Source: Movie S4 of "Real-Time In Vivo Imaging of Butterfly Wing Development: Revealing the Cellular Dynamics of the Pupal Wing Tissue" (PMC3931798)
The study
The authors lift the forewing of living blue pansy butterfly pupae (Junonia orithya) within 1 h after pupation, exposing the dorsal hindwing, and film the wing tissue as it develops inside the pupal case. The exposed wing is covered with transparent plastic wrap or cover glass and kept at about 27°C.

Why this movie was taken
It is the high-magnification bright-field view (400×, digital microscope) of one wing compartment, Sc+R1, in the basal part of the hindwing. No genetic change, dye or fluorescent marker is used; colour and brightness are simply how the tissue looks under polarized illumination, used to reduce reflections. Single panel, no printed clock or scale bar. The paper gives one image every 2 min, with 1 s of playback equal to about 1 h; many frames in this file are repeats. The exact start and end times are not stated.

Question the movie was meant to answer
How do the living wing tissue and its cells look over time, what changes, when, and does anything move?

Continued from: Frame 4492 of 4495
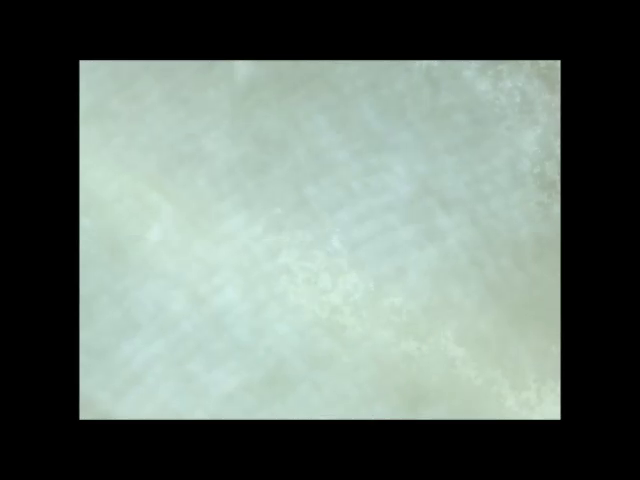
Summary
The pupal hindwing is a sac of two epithelial sheets around haemolymph, supplied with oxygen by tracheae whose fine branches end in tracheoles. I use frame numbers because the film has no clock. At 30 frames per hour it would last 150 h, but many frames are repeats and the biology suggests a faster clock, perhaps 60 per hour (75 h in all).

The epithelium begins smooth (frame 1), and refocusing reveals tracheae, twigs and tufts (316). From about frame 800 the whole wing contracts in brief, reversible pulses. They grow from a slight twitch to more than a trachea's width, mostly 40–56 frames apart from about 1900, and continue to the end. Pale specks at first change places, probably as haemocytes (991–1432); denser specks then line up in oblique rows, probably scale precursors (1585–1972). Between about 1857 and 2050 the paired tracheae close up in steps, leaving a narrow gap. The tissue then slides outward until about 3570 and later returns inward. From about 4180 it turns milky, which fits growing, unpigmented scales. Near 4300 a refocus hides the tracheae.

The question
The movie answers partly. It shows clearly that the living wing moves: pulses recur for most of the film, tracheae and dark spots shift unequally (1972, 3907, 4357), and tracheole tips rearrange (964–1585). It supports, less firmly, a sequence from smooth sheet (1) to rows (1972–2773) to a milky surface (4235–4492). Single cells are not reliably resolved, and no division or scale outgrowth can be followed. Refocusing (316, 775, 991, about 2150 and 4300) and lighting changes mean that first appearance may be first visibility. The cause of the pulses is not shown. Absence of scale pigment is expected if, as in related wings, contractions end well before pigment forms.

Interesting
First, the pulses strengthen as they become less frequent. In the blue butterfly *Zizeeria maha* contractions also grow as they slow and end by about 71 h (PMC8320941), while *J. orithya* eyespot colours develop near 150 h (PMC6237780). That is my reason for preferring the faster clock. I am confident of the pulses, but their exact interval is limited by sampling. They could come from the epithelium, or from body movements that drive haemolymph, as in moth pupae (PMC3061581). Filming the abdomen and wing together, with pressure recording and a myosin inhibitor, would separate these.

Second, the paired tracheae close in steps that coincide with pulses (1857–1993). Contractions may ratchet the tissue into its final shape, though tilt or sliding between the two sheets could contribute. Laser cuts and three-dimensional tracking would test this.

Third, dark spots accumulate (3340), and two of them draw together, then separate (3907, 4357), one moving about twice as far as the other. They could be melanised injuries in sliding layers, or a mobile dark haemocyte like the one reported in *Z. maha* (PMC8320941). I am unsure. Sectioning, phenoloxidase inhibition and comparison with unoperated wings would help.

